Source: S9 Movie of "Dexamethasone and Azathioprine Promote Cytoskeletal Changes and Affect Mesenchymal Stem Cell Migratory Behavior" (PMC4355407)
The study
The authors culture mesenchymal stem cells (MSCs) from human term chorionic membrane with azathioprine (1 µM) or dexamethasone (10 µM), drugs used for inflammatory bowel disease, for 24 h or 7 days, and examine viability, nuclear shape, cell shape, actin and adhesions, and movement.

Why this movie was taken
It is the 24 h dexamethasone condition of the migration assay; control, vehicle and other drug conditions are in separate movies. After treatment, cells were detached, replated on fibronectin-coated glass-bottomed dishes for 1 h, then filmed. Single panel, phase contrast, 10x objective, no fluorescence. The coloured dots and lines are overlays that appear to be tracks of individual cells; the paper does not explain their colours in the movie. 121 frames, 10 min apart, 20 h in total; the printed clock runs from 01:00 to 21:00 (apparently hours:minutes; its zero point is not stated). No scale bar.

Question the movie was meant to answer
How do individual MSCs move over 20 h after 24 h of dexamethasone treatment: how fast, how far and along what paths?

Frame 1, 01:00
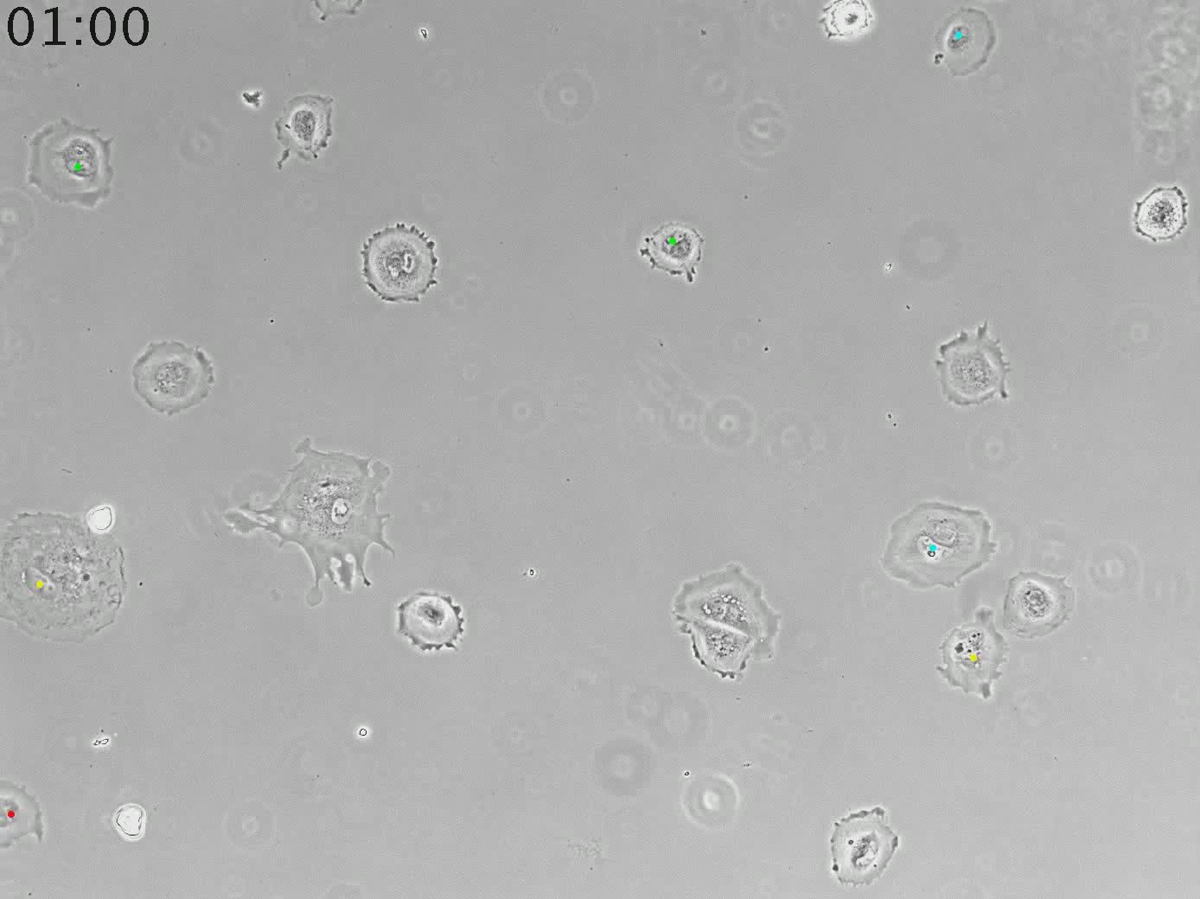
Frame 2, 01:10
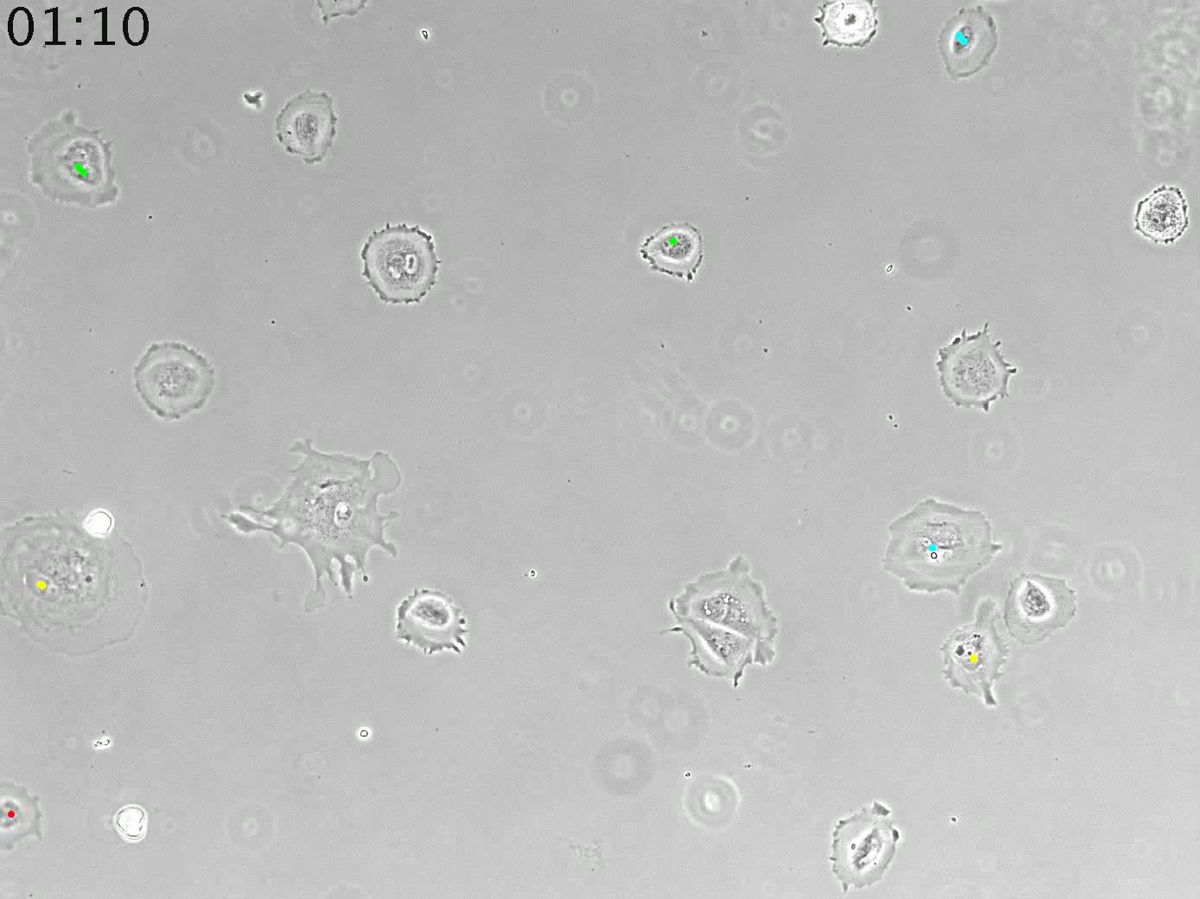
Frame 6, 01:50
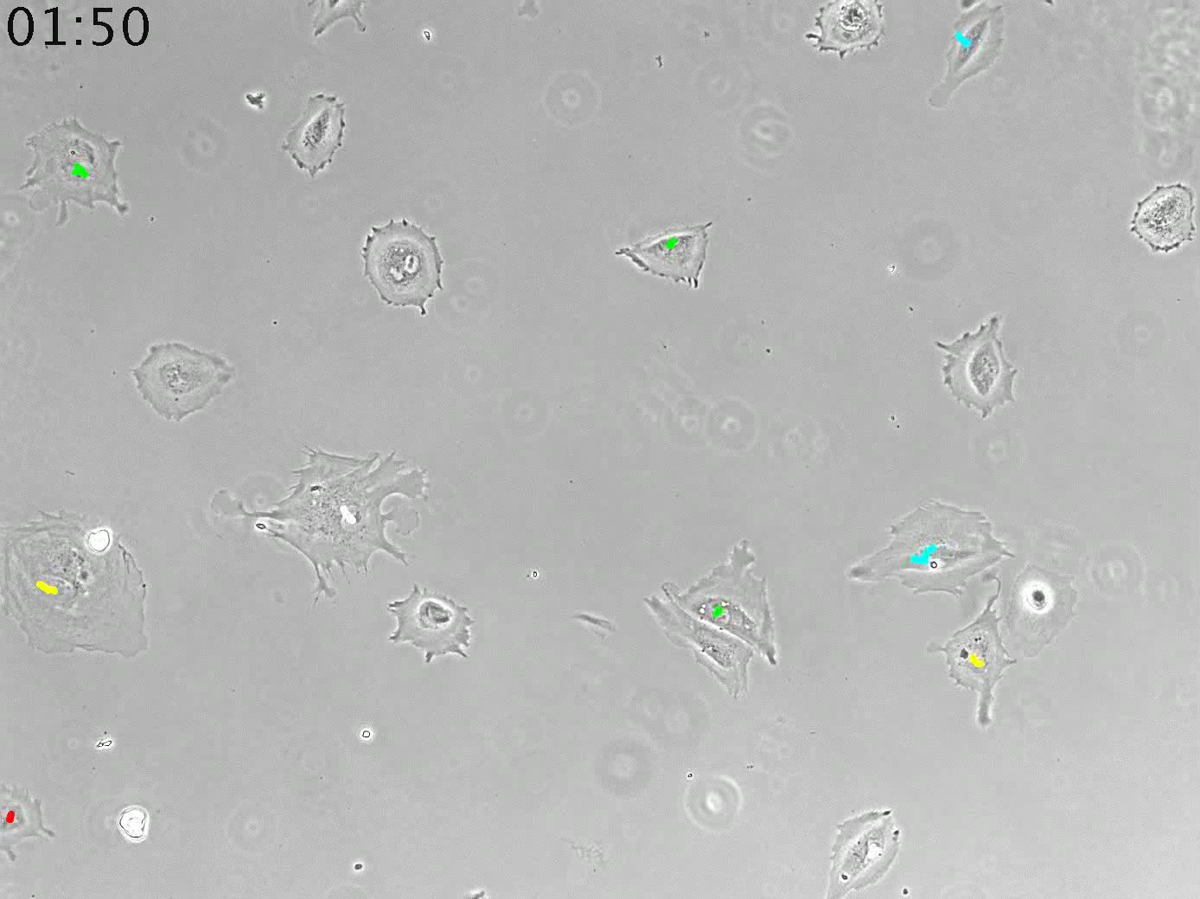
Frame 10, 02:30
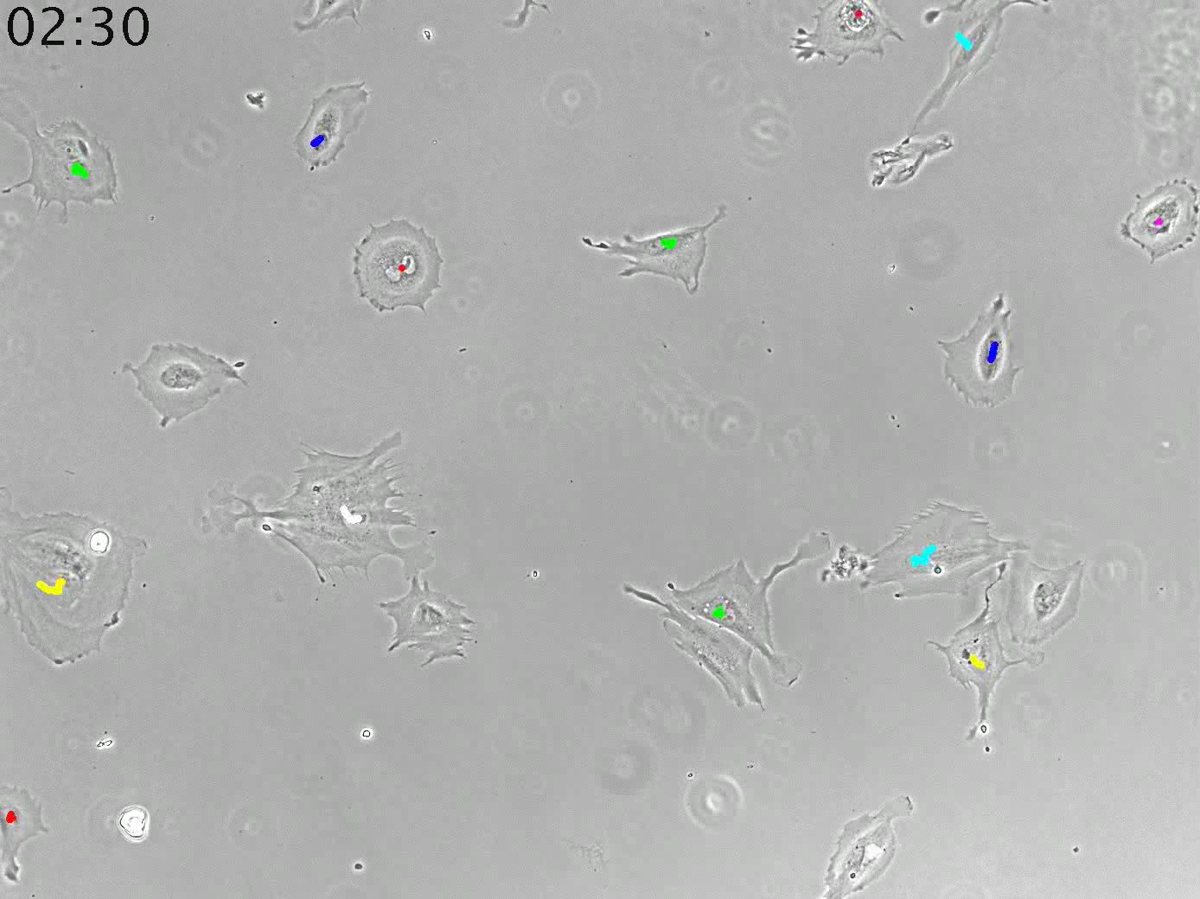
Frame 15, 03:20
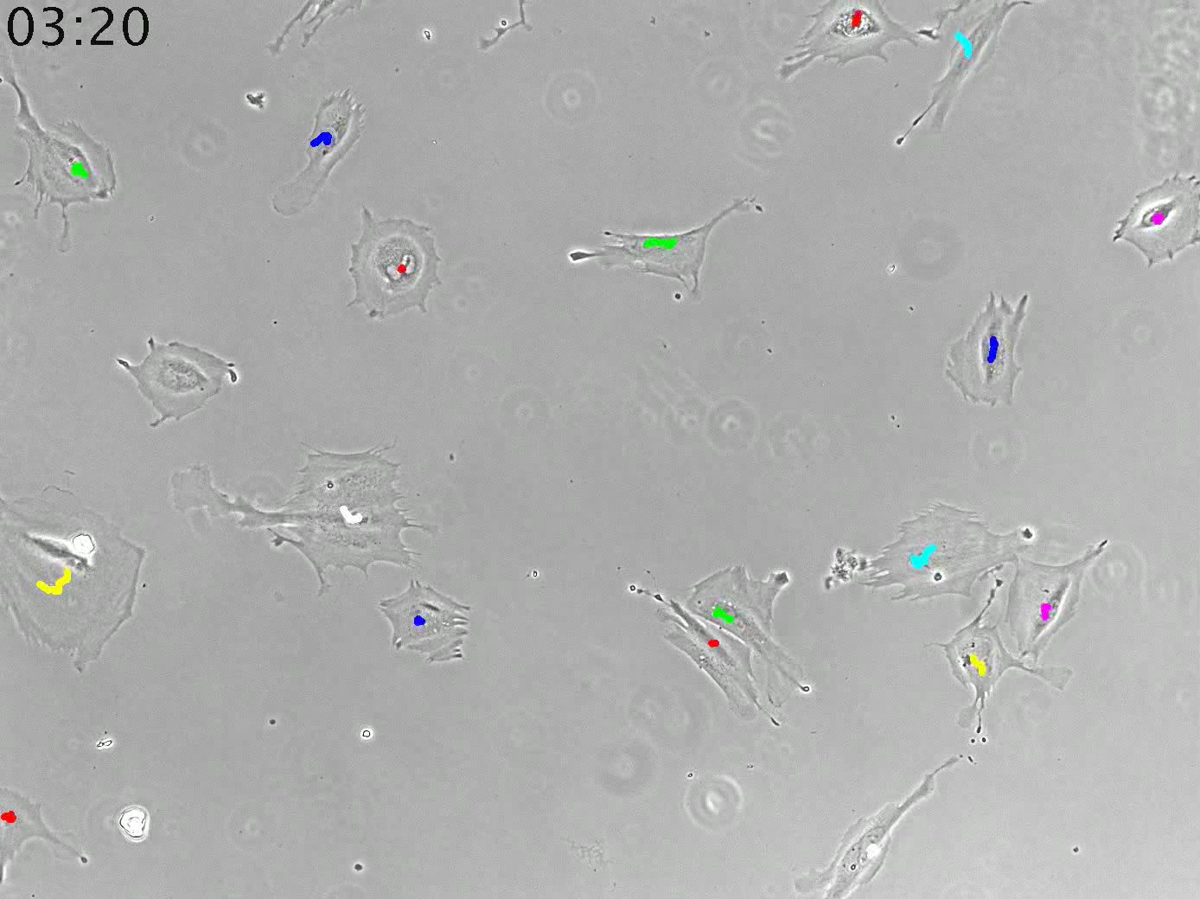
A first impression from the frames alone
Largest cell centres itself on a bright rounded body, keeps it for about 16 h, and the body appears to shrink: possible engulfment. Seen: at 01:00 a bright sphere sits at the ruffled margin of the largest cell. By about 01:10 a thin lamella passes beyond it. Over the next 3 h the tracked cell centre moves toward the sphere, with a transient bright ridge of cell body beside it at about 03:10-03:50. From about 04:20 the sphere lies near the cell centre, stays there to the end, and looks smaller and less bright than at the start. The cell's net travel then almost stops. A similar sphere on bare substrate at the lower left stays bright and in place for 20 h, so the change is not obviously general. Established: MSCs can take up apoptotic cells, and glucocorticoids increase efferocytosis in macrophages. Inference: the cell may have captured a dead or unattached cell, moved it inward by retrograde flow or moved beneath it, and partly engulfed it. A body simply stuck on top and slowly losing volume is the main alternative.

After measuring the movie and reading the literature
Stem cell carries a rounded body inward
One spreading stem cell draws a bright rounded body from its edge to beside its nucleus and carries it for the rest of the film; the body does not shrink measurably, and two cells without the drug also picked up and carried material, so neither engulfment nor a drug effect is shown.

What cannot be settled comes first: whether the body is inside, above or below the cell, whether it is dead, and what moves it. These need z-stacks, membrane, pH or viability dyes, and marked actin; none exists for this movie.

What is seen, in one cell, is capture and retention. At 01:00 the body touches the margin of a spreading cell, and within 30 min a thin lamella extends past it. It moves 21.6 px in 50 min while an isolated sphere shifts 3.8 px. The tracked nucleus also approaches, and their separation falls from about 90 to 20 px by frame 24. A raised ridge of cell body forms beside it at frames 12-18. It stays on the cell to the end, but not at a fixed centre: it changes sides of the nucleus, overlaps it around frame 100 and lies about two diameters away by frame 110.

The reported shrinkage is not supported. Where the yellow track does not hide it, the outline is 20.1 px at frame 1 and 19.2 px at frame 110, with scatter from 17.8 to 24.8 px and no measurements at frames 73-109, so a change of about 10% could be missed. Bright area falls largely as the track covers the body; the uncovered isolated sphere also loses bright area as the background dims. Saturation prevents a fine brightness test.

Companion movies argue against a drug requirement. One untreated cell gathered a debris clump over about 8 h and carried it; one vehicle-treated cell carried a bright body from tip to nucleus and migrated far with it. Another untreated cell drew a sphere on to itself too late to test retention. Three contacts led to no carriage. Thus 3 of 7 contacts noted by eye, this one included, gave long carriage. This shows that carriage happens without dexamethasone, not how often or whether the drug changes it.

The best-supported account, about 70%, is external attachment followed by inward carriage through surface flow and cell reshaping. Engulfment remains at about 20%: MSC uptake is established elsewhere, but here there is no measurable shrinkage and no visible vacuole, with part of the view hidden by the track.

The source-paper passages read and Fig 7 do not report the event. The nearest opened result is stromal-cell engulfment of dead neutrophils with z-stack proof; movement of edge-bound objects toward the nucleus is also known. What remains is a single descriptive case, and a caution that a growing overlay and falling illumination can imitate shrinkage.

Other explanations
1. Engulfment (efferocytosis or cell-in-cell), about 20%. For: MSCs engulf apoptotic fragments and dead neutrophils; the body stays with the cell. Against: no measurable shrinkage, still strongly phase-bright, no vacuole or lasting nuclear indentation visible, though the track hides part of the area. Delayed degradation or a partial cup is not excluded.
2. Cell lies on top of the body, about 7%. For: lamella passes it early. Against: it later moves tens of pixels under a well-spread cell.
3. Loose body, chance superposition, about 3%. Against: about 20 h retention.
4. Dexamethasone-enhanced uptake (a separate question of cause): not supported. One event in this movie, long carriage also in control and vehicle, uptake unproven; rates were not compared.
5. Capture stalls the cell (separate question): not supported. One S5 vehicle cell migrates far with its load; here slowing may be the end of spreading.

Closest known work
Nearest: PMC10349065 (opened, keyword passages): murine bone-marrow stromal cells engulf end-stage neutrophils, confirmed by z-stacks; MerTK not expressed. Same: stromal cell and rounded dead cell. Differs: species, target, proof of uptake; no dexamethasone test in the passages read.
PMC9537123 (opened, keyword passages): human MSCs phagocytosed apoptotic fragments, 91-94% of cells at 5-20 h. Differs: labelled fragments of a few micrometres that disperse (described for Muse cells); here one whole rounded body, uptake unproven, no break-up.
PMC5299216 (opened, keyword passages): beads bound at a 3T3 lamellipodial edge are carried rearward; surface-bound objects move toward the nucleus. Differs: 1 µm beads, short times.
PMC5101832 (opened, keyword passages): mouse MSCs invaded by embryonic stem cells by entosis, inner cell in a large vacuole; no such vacuole seen here.
PMC3123306 (not opened; abstract): dexamethasone enhances Mertk-dependent phagocytosis in human macrophages.
Left as new: only the description of a chorionic MSC carrying a whole rounded body for about 20 h; no new mechanism.

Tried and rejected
Shrinkage by thresholded bright area: rejected, because the overlay covers the sphere and illumination falls; replaced by outline fits on unoccluded rays. A first brute-force ring fit returned nothing. The speck detector in a check was unstable and is not used; no exactly repeated frames were found. The track-tip reader misses many late frames. Bright cells at frame 121 of S7 are a late pair of rounded cells, perhaps a division, not capture. Bright spheres are not all dead: a rounded cell in S10 spreads later; another S10 sphere breaks up on bare substrate, so such bodies can change without any cell. The earlier wording that gathering is ordinary behaviour was narrowed after counting contacts that led to no carriage.

